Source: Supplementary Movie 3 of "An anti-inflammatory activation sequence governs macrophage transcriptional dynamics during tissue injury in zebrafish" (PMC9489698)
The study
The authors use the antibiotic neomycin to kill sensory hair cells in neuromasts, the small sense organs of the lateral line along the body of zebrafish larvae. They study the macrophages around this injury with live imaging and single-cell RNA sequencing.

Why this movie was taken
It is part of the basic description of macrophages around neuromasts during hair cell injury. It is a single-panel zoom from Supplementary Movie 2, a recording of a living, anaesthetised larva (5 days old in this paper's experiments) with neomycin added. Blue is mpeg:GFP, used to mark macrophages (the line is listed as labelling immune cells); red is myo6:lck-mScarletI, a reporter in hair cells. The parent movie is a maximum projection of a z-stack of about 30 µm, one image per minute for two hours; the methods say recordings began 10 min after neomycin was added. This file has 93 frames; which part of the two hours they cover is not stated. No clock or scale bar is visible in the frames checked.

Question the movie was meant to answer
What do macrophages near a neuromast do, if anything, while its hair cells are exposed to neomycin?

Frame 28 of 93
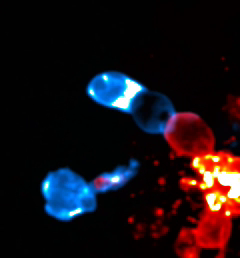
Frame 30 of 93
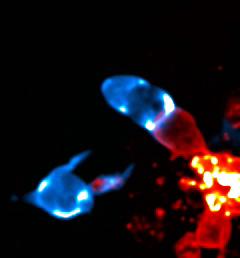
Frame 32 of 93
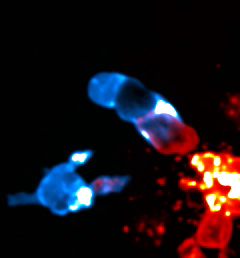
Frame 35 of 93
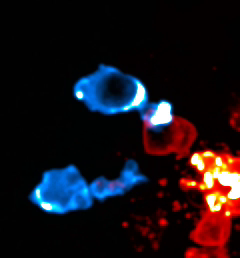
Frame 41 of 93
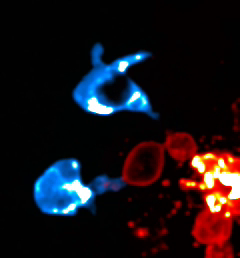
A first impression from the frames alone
A macrophage cups more than half of an intact-looking hair cell, pulls on it, then lets it go. Seen: GFP spreads as a layer (28), then a collar (29-30), then a cup over more than half the cell (32). It collapses to a GFP-rich knob (35) and slips off (37-41). The mScarletI drawn into the knob leaves with the hair cell, so no bite is visible. The same macrophage enclosed dim speckled bodies before and after, one of them at least as large, so size alone does not explain the failure. Inference: remaining junctions or cortical tension, or an absent or reversible eat-me signal, decide whether a cup can close. An aborted engulfment of a hair cell that had kept its outline is unusual to see live.

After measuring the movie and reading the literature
Macrophage grabs a hair cell, then releases it
In one living zebrafish larva given neomycin, a macrophage wrapped roughly half of one smooth-outlined hair cell and shifted it, then let go within about five minutes; the cell then split in two, and part of it was seized by a second macrophage some 37 minutes later.

What could not be tested comes first: there is no z data, no death or eat-me marker and no second neuromast. The finding is one released cup on one hair cell.

A macrophage that has just enclosed a dim speckled body touches a smooth-outlined hair cell at the cluster edge (main frames 26-27). GFP spreads as a sheet, a collar, then a cup. In projection it covers 22% of the cell at frame 28 and 56% at most (frame 31), with dips between, or 37% at a stricter threshold, so 'more than half' is borderline. The hair cell shifts about 23 pixels toward the macrophage while the cluster shifts less than two. The cup collapses to a knob, last touches at about frame 37, and leaves. Summed red is similar before (191-204k) and after (191-217k), which rules out only a large bite. By the parent's clock (30 s per frame; the legend says one minute) the grip lasted about five minutes.

The first reader stopped too soon. The cell was not simply intact: it was dimming before contact and swelling around it. On release its trailing edge returned toward the cluster, then moved out again at frames 39-41 after the macrophage had gone; a mask change may explain part of this. A lobe grew, and by frames 42-43 there were two membrane-bounded bodies off the cluster. About 37 min after release, a remnant of the larger one divided at the other macrophage's tail, and a 353-pixel outlined fragment is held in GFP at the end. Its digestion is not seen.

Why the cup failed is unknown. Here five dim or speckled bodies and one mostly dark body were enclosed, against none of three whole outlined cells. But two of those three broke up at contact, the counts are unblinded and share macrophages, and the held outlined fragment speaks against outline as a bar. Recoil favours a remaining attachment; the pieces staying free after detachment speaks against attachment as the only cause. A macrophage-intrinsic abort is equally open: zebrafish microglia abort about 40% of cups (PMC9674339), and this macrophage carried a large fresh vacuole, though it later enclosed another body.

The source paper cites these movies only for early phagocytosis; nothing on released cups was found in the text and review passages or Figs 1-2. Figs 3-5 were not opened. Movies 4 and 5 cannot resolve single cups. Released cups are known. What remains new is the setting and this cell's sequel of displacement, splitting and piecemeal capture, seen once; that the pull caused it is untested.

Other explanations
1. Overlay at another depth, no grip (about 10%): against, 23 px movement and a waist at the cup edge in the same frames; for, maximum projection.
2. Hair cell moved or died by itself, macrophage only touched it (about 10%): for, dimming and swelling from frame 24-25, before contact; against, position was steady to within 1.5 px until GFP spread at frame 28.
3. Macrophage-intrinsic abort or full macrophage: for, a fresh vacuole (GFP region 61 x 38 px at parent 145) lay behind the cup, and about 40% of zebrafish microglial cups abort (PMC9674339); against a fixed limit, the same macrophage later enclosed another body (50 x 48 px, parent 204).
4. Outline-dependent choice (first reader): by eye, 5 dim or speckled bodies were enclosed (parent 97-105, 128-135, 180-187, 191-206, 192-212; the first inferred from a dark vacuole appearing as the red body faded) plus one mostly dark body (213-226), against 0 of 3 whole outlined cells (90-96, 118-121, 146-156). Against: the other two outlined cells broke up at contact and remnants may have been eaten; the outlined fragment held at 235-241 shows an outline is no bar; unblinded, shared macrophages, one neuromast.
5. Two superimposed cells, not one splitting (about 10%): against, a neck joins the lobes and summed red is similar before and after; for, projection and mask limits.

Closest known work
PMC9674339 (passages opened), nearest: zebrafish brain microglia make about 10 cups per hour, almost 60% close and 40% abort; an abort is a cup lasting at least 1.5 min that fails to close or is released. It cites Mazaheri et al. 2014 (not opened) that aborts do not track visible target features. Same: released cup, live zebrafish. Left as new: a lateral line macrophage, a hair cell still in its organ, its displacement and later splitting.
PMC7820375 (passages opened): macrophages engulf hair cell debris after neomycin; PS seen only on apical surfaces; no released cup in the passages read.
PMC12716991 (abstract only): target tension biases macrophages between nibbling and whole uptake, opsonised cells.
PMC4553390, PMC7612538 (search abstracts only): live clearance of dying cells, not this event.

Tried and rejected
Drift: cluster shift under 2 px to frame 49. Spliced or repeated frames: no such pattern in frame differences. Bleaching as cause of the dimming: a lower red region stayed 146-151 over frames 16-36, though it fell to 128 by frame 56. A line-profile measure failed because it crossed the cluster and GFP. A first red segmentation merged the cell with the cluster and was replaced. Permanent escape: rejected, a fragment is later held in GFP. Scale in micrometres not given: the bar's length is not stated.

